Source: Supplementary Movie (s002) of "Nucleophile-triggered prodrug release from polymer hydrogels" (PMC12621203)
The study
The authors attach tertiary amine drugs to a dextran-based hydrogel through a linker designed to be cut by nucleophiles such as glutathione (GSH). They test gels carrying a caged form of gefitinib, an EGFR tyrosine kinase inhibitor, on A549 human lung cancer cells in a wound healing assay.

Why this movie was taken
It shows the condition with both the prodrug gel and the trigger: a hydrogel patch with 5.0 mM conjugated gefitinib prodrug, 1% DMSO and 400 µM GSH. The other conditions (gel without prodrug, gel without prodrug plus free gefitinib, prodrug gel without GSH) are not in this file. It is a single brightfield view with no fluorescent marker; the cell-free band between the two cell areas is the wound. The black side bars are only video padding. The assay was followed for 72 h at incubator conditions; the frame interval and exact time span of the movie are not stated, and no clock or scale bar is visible in the frames seen.

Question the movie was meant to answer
What happens to the A549 cells and to the width of the wound over time with the prodrug gel and GSH?

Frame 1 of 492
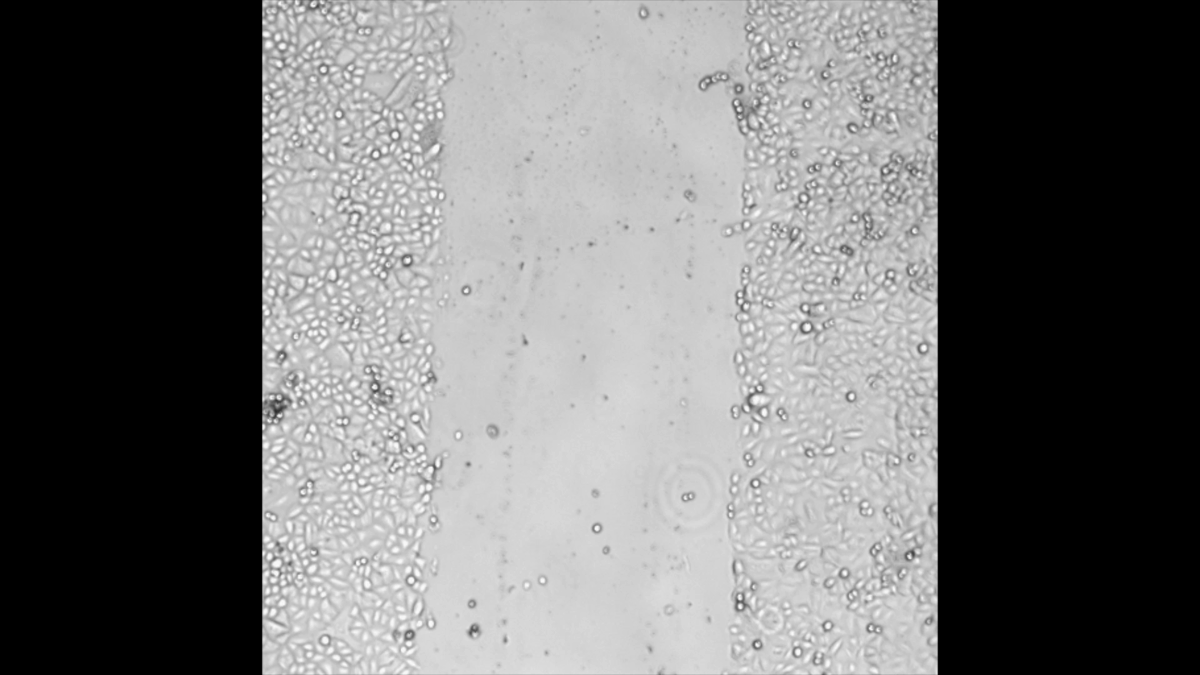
Two sheets of A549 lung carcinoma cells face each other across a bare strip of substrate, and nothing has yet begun to close it. Each sheet is a nearly confluent, cobblestone epithelium. In other work, A549 cells freed at an edge extend lamellipodia, pull on the substrate and draw their followers along, while division adds cells behind. EGFR supports this through ERK and PI3K signalling to the actin cytoskeleton and the cell cycle.

The experiment asks whether GSH cuts the linker and frees enough gefitinib from the gel to block that receptor. A549 carries wild-type EGFR and mutant KRAS, which drives ERK downstream of it, so in other studies it is only modestly sensitive; any effect could be slowed migration, slowed growth or, at high dose, death. The gel itself cannot be made out here, so release must be inferred from the cells.

At this moment the margins are fairly straight and lined with compact, rounded cells without broad lamellipodia, so the edge cells have probably not yet polarised. Round, refractile cells on both sheets could be loosely attached, mitotic or dying; one frame cannot separate these. The few isolated round cells in the gap are probably stragglers from making the wound.

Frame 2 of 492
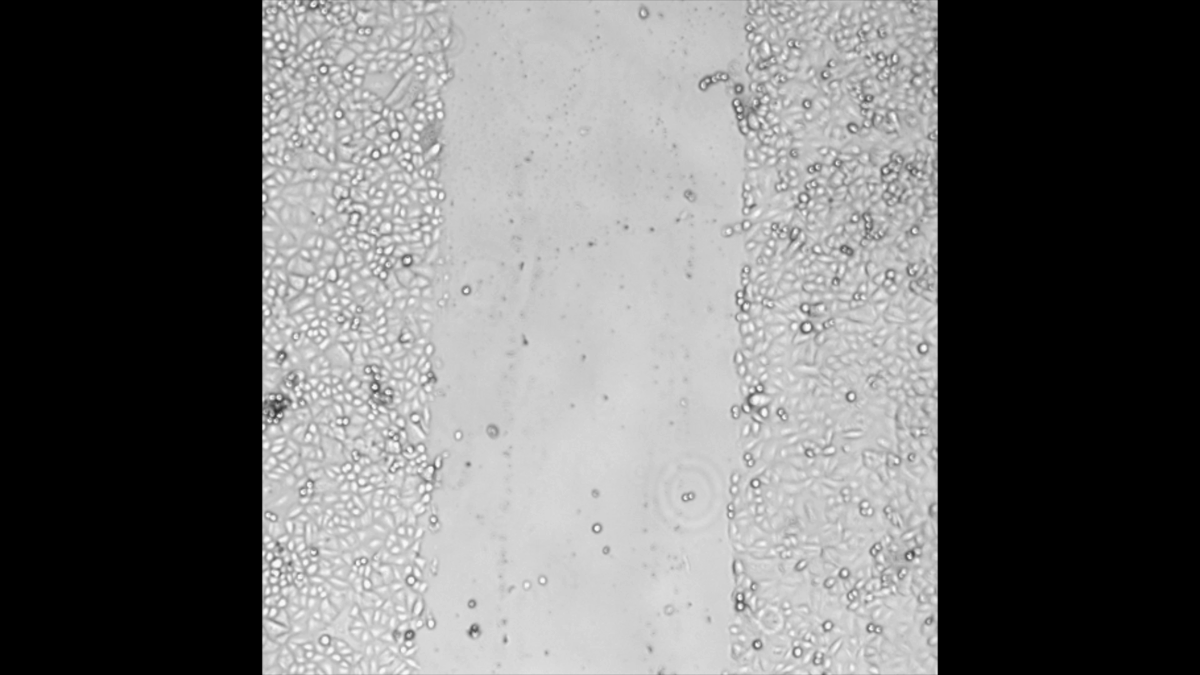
The A549 sheets cannot be seen to change here, because this frame repeats the same camera image: every edge cell, round cell and cell in the gap is identical. The movie shows each image for about seven frames. If its images span the 72 h assay evenly, a new one arrives about once an hour.

This stillness therefore says nothing about gefitinib, about the lag before freed edge cells reorganise their actin and adhesions, or about how firmly the round cells are held. The hourly spacing also limits what can be read later. Slow advance of a margin and the flattening of a cell can be followed from image to image, but a lamellipodium that extends and retracts within minutes, or the steps of a single mitosis, will fall between them.

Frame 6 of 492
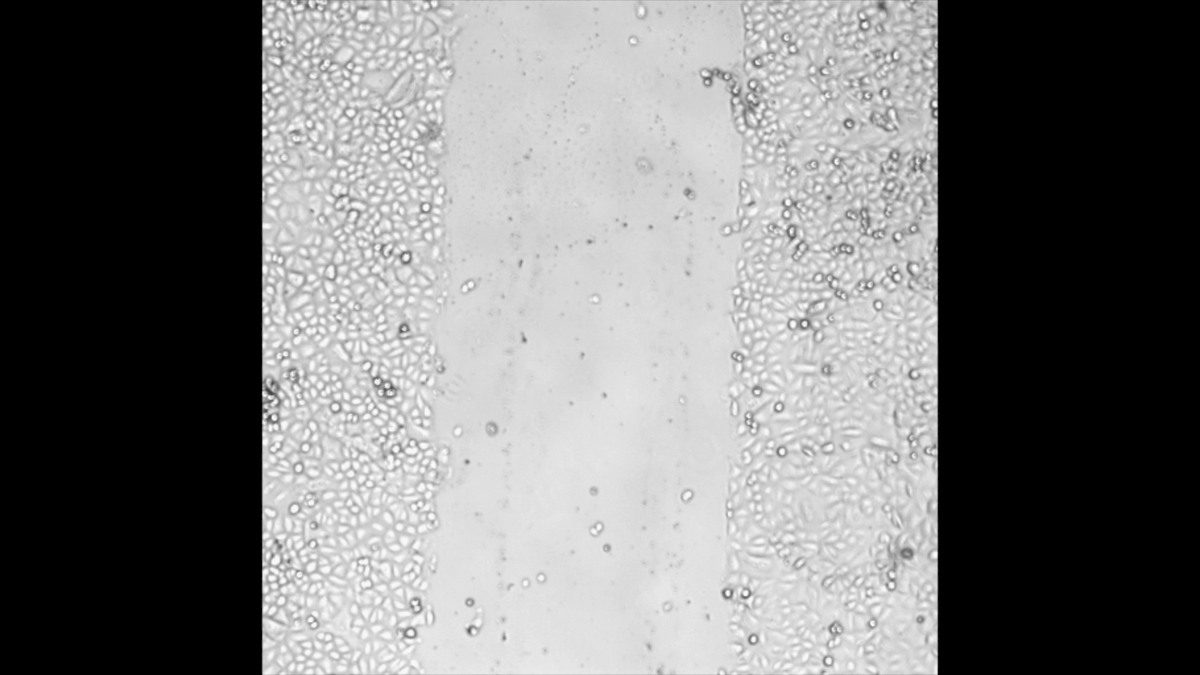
In the first hour the edge cells have begun to settle and spread, but the sheets have hardly advanced: the margins have moved by much less than a cell diameter, too little to call migration. Many of the round, refractile cells along the margins are gone from their old places, leaving a border mostly of compact cobblestone cells, probably as loosely attached cells spread or drift off and the edge cells rebuild actin and adhesions.

Round cells over the sheets have moved and new ones have appeared in the gap, so at least some are loosely held or floating. Two single round cells in the gap are now tight doublets in the same places. Division explains this well, because a dividing cell rounds up and splits within about an hour; a neighbour landing beside each one is less likely but not excluded. The pair seen in the gap at the start has become a single brighter, oval body, so it may be settling and flattening.

So early a picture cannot show whether EGFR is inhibited: little gefitinib may have been released, and mutant KRAS could sustain ERK signalling.

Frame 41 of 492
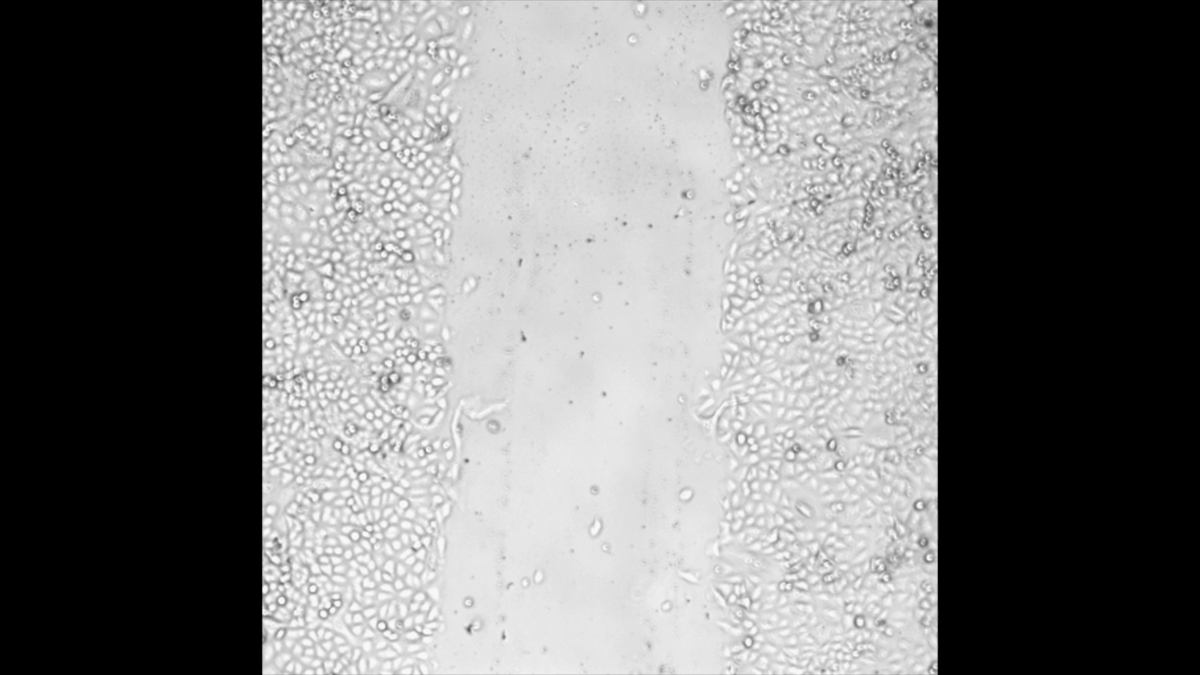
Both A549 sheets are now migrating, slowly and together. Over about five hours each margin has advanced by roughly one cell diameter and the wound is about 7% narrower, so this is more than settling. Most edge cells stay compact and joined to their neighbours. At mid-height on the right, and later lower down, a few edge cells have fanned out behind pale, ruffling protrusions, probably leader cells driven by Rac-dependent actin assembly.

The long process opposite, on the left, began differently. A flat cell with this process appears already extended in the bare gap just ahead of the sheet, and a stretched edge cell reaches its base only later. It has not moved since, so it is more likely a loose cell that landed and spread than a leader.

The sheet cells are also dividing: round cells are replaced by paired bodies in about the same place, which flatten into the sheet as neighbours. The two doublets in the gap have also flattened and stayed together, one still clearly two-lobed, which strengthens division.

The sheets remain intact. Any gefitinib released so far has stopped neither motility nor mitosis; slowing cannot be judged without the controls.

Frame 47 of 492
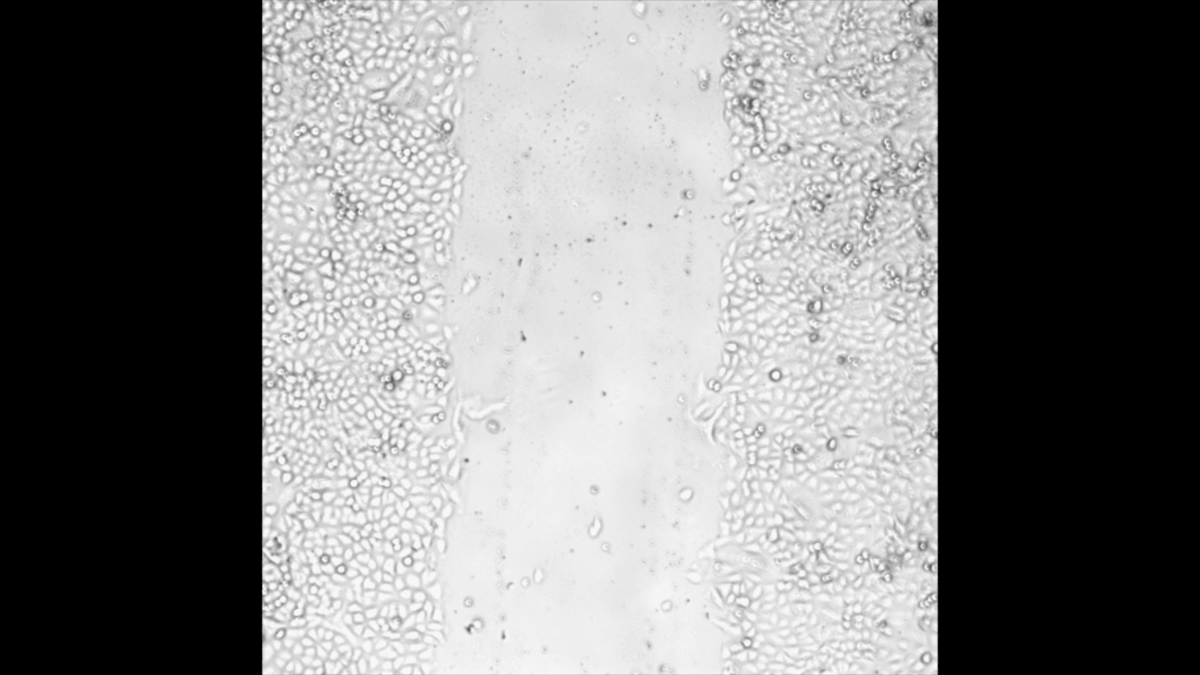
The A549 sheets keep closing at their earlier pace: in about one hour each margin moves only a fraction of a cell diameter, as expected at a few cell diameters in ten hours, so this is not a pause. Leader activity is local and uneven. Low on the right sheet, cells have pushed pale protrusions further into the gap. At mid-height on the right, edge cells have fanned out further behind thin ruffles and one has taken a broad triangular shape, consistent with new adhesions and traction.

On the left, the long process has not extended. The elongated edge cell that had reached its base has shortened, while compact neighbours occupy the margin below, probably as its rear retracts or its adhesions turn over. This fits an anchored cell that the sheet is approaching, more than one pulling the sheet.

A round cell behind the right margin has been replaced by a doublet, so mitosis probably continues there. EGFR inhibition could still be partial, but one hour of ordinary advance cannot show a drug effect.

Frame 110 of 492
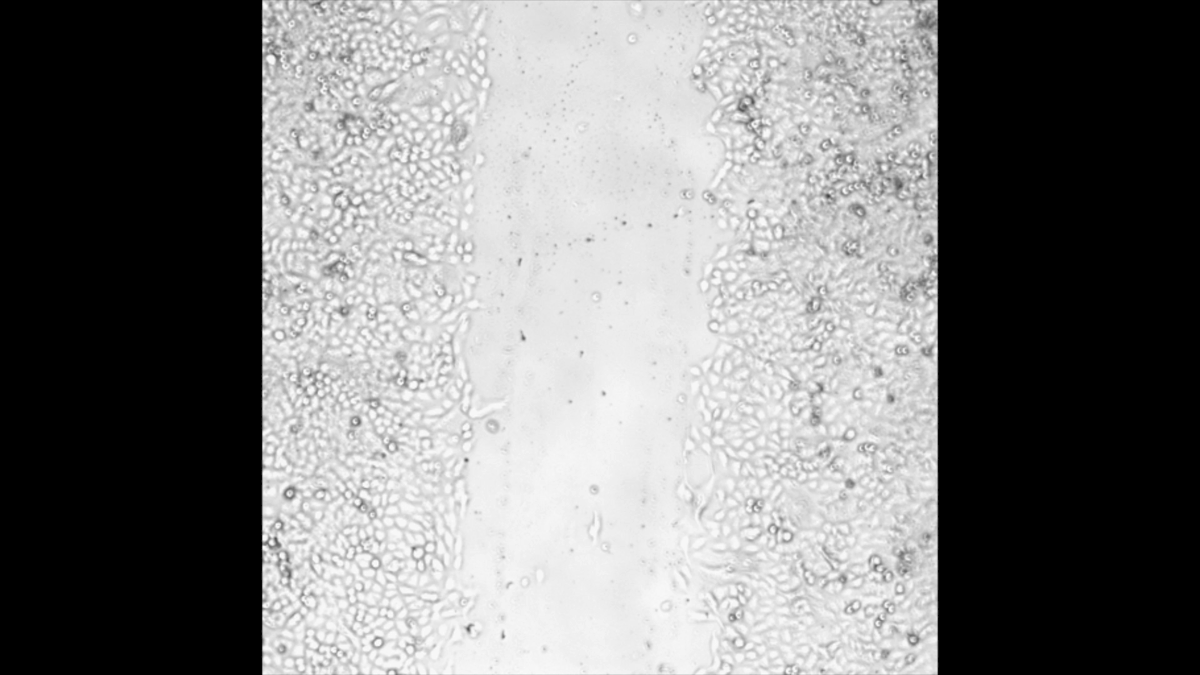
Both A549 sheets continue their collective migration, narrowing the wound by roughly another eighth over about nine hours, close to the earlier rate. Left edge cells mostly stay joined along a fairly smooth margin. They have caught up with an isolated cell and with the base of the mid-height process, whose tip has not moved, so that process is not pulling the sheet forward.

The fan at mid-height on the right has turned along the margin. Two crescent-shaped cells crawl down it behind thin ruffles, trailing long tails, at about one cell diameter an hour, several times faster than the sheet front. Free of close neighbours, these cells are plainly motile. Cells then close behind them, and the tails and crescents come to enclose a small bare pocket that still persists. The rest of the right edge is scalloped, probably from uneven traction or contractile actomyosin.

Round cells still turn into doublets that flatten into the sheets, including one at the right margin, so division probably adds cells behind the front. More round, refractile cells also lie over both sheets; crowding, detachment or early death remain possible. Any gefitinib released has blocked neither migration nor mitosis, though partial slowing remains possible.

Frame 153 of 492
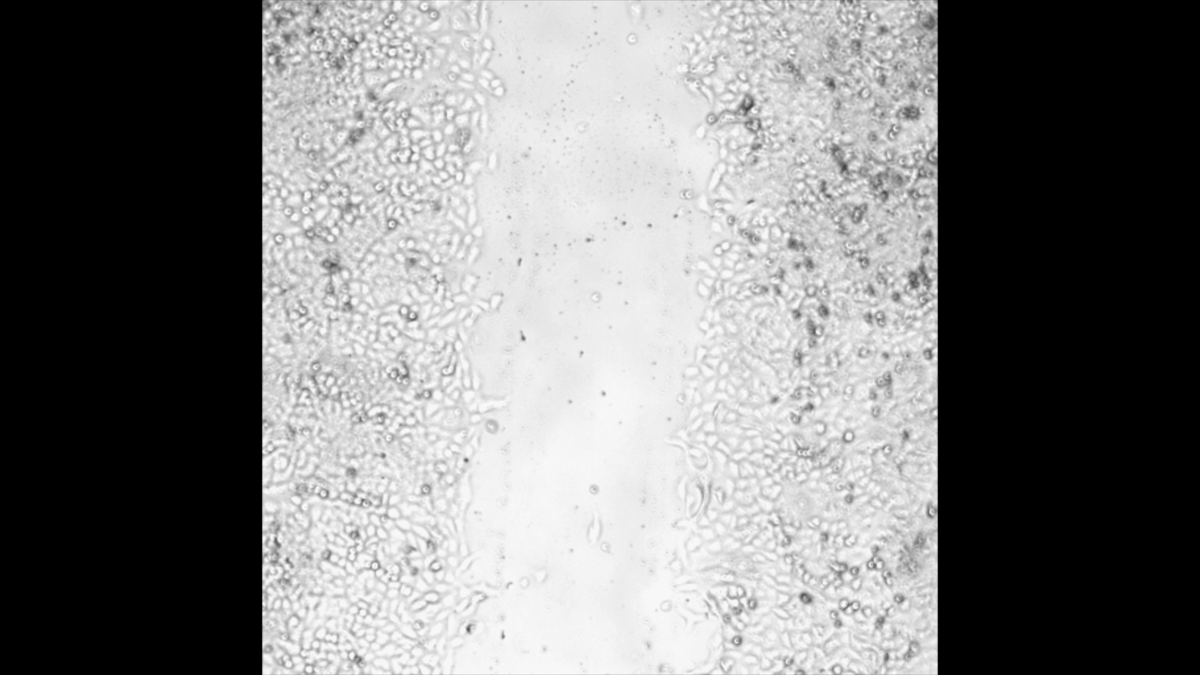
Both A549 sheets are still advancing, only a little more slowly: the wound narrows by about 7% in roughly six hours. The left margin is no longer smooth. At mid-height and above it, single cells have pushed ahead of their neighbours, beginning as pale, flat protrusions into which a compact cell body then moves. This is consistent with protrusion, adhesion and contraction in individual cells, and the followers lag behind. Near the top of that margin an edge cell rounds up, becomes a doublet within an hour and then two flat daughters that sit at the front, so division also adds to the advancing edge. The older mid-height process still has its tip in place while the margin fills in around its base.

On the right, cells have filled the hollow at mid-height, and long, curved cells have narrowed the bare pocket lower down, probably by crawling into it, perhaps helped by actomyosin tension.

Dark, round cells have become more numerous and scattered over the right sheet. Many look out of focus, so they probably lie above it, extruded by crowding or detaching; drug toxicity is possible but unproven. The sheet beneath stays continuous, so any released gefitinib has stopped neither migration nor mitosis.

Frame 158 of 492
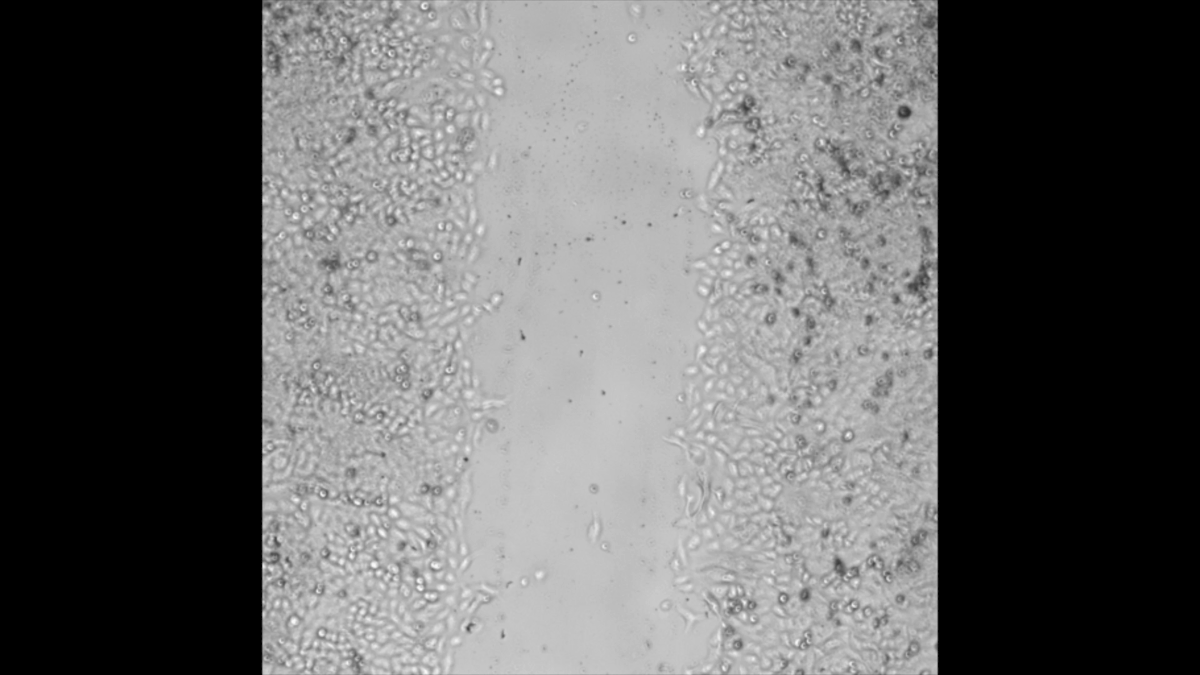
Over about one hour the A549 margins barely move, as expected at the present pace, so this is not a stop; a few edge cells keep remodelling. On the right margin just above mid-height, one compact cell has become pointed toward the gap, probably through local actin-driven protrusion, but its neighbours have not followed. Lower down, curved cells still border the small bare pocket, and a branched cell with thin processes stands out near the bottom of that margin. The left mid-height processes keep their tips in place.

Over the right sheet, many dark, round cells have changed position while others, including a cluster near the upper margin, have stayed. This supports a mixture of loosely held or floating cells and attached ones. Their movement does not establish death, and the overall darkening is a change in illumination. So brief an interval cannot distinguish partial EGFR inhibition from the sheets' normally slow, uneven migration.

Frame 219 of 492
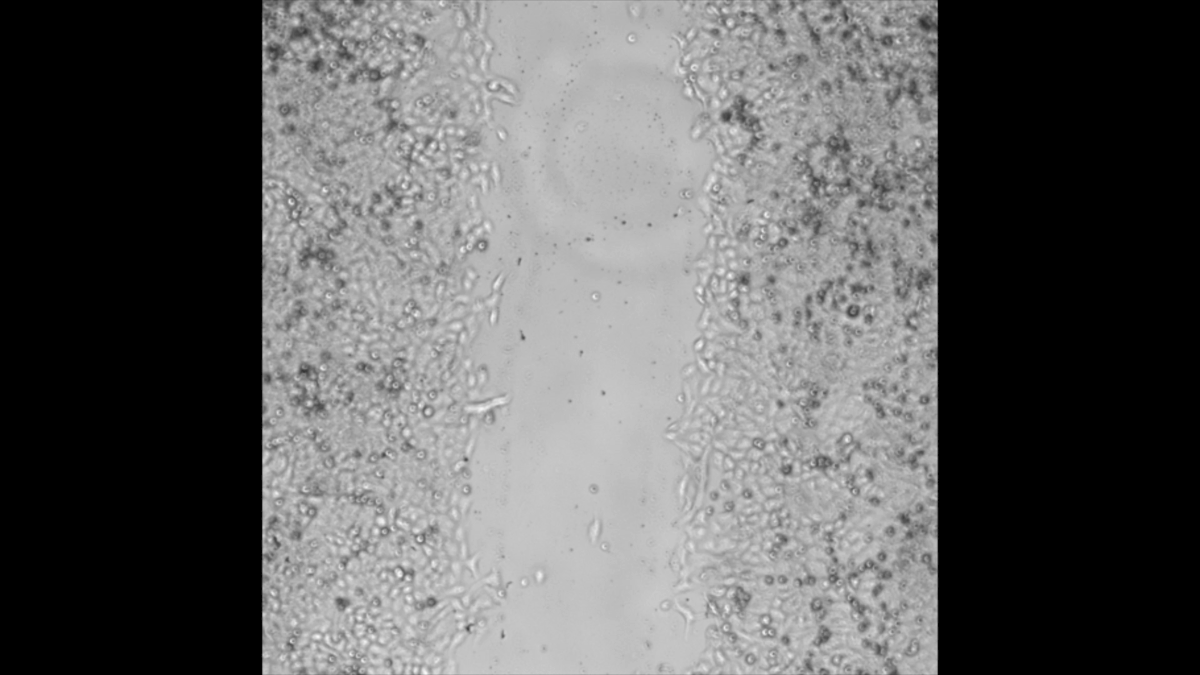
The A549 sheets are still creeping forward, but at about half their earlier pace: over roughly nine hours the wound narrows by only about 6%, as single edge cells move while most of the margin holds. On the left, the upper mid-height process splays at its tip and is replaced by two elongated cells lying along the wound. They probably turned sideways, though a division is possible. The process below stays thin at first, then becomes a thick, bright rod with its tip barely advanced, so the cell body has probably moved into an anchored protrusion or contracted. On the right, edge cells mostly reshape, and long cells further narrow the lower pocket. The elongated pair in the gap stays put.

The cells have not left the cell cycle: along the upper left margin several doublets appear together late in the interval and settle as neighbours, as dividing cells do. Slowing is therefore not simply a halt in proliferation.

Dark, round cells have increased over both sheets, now clearly including the left. Crowding, detachment and gefitinib toxicity could all contribute. Where flat cells can still be seen, the sheets remain continuous. Weak advance with active edges fits partial EGFR inhibition, but also naturally slow A549 closure.

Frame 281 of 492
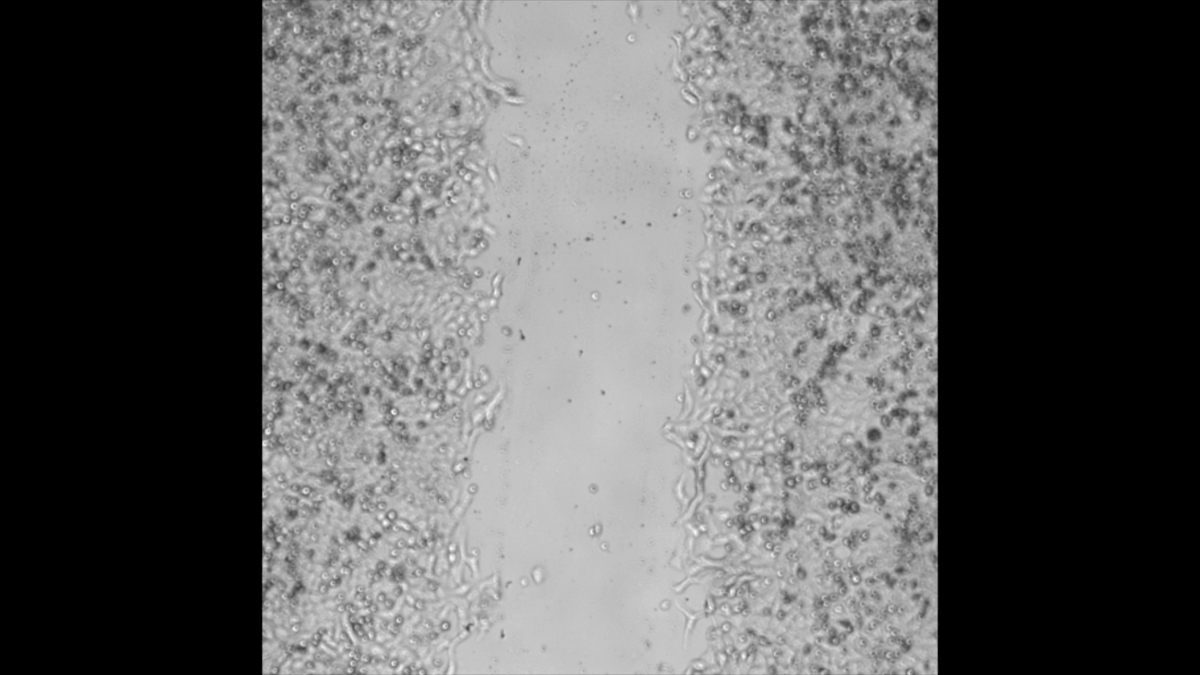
Both A549 sheets have largely stalled: edge cells still change shape, but the wound is almost as wide as before. On the left, the thick rod holds for about half the interval, then shortens and tilts along the margin as a spindle, so its forward adhesions have probably released. At mid-height on the right, the compact cobblestone edge becomes sparser, with stretched cells and small gaps between them, suggesting weakened contacts or cell loss. Lower down, thin strands still surround the pocket.

Dark, round cells increase steadily over both sheets, now close to the margins, and a few lie just beyond them. Late in the interval, the elongated cell in the gap rounds into two small bodies; division or a dying, fragmenting cell would both fit.

Stalling together with rounding and a thinner edge makes drug toxicity or loss of adhesion more plausible than before. Overcrowding, exhausted medium or effects of gel and DMSO remain possible, so this cannot be assigned to released gefitinib without the controls.

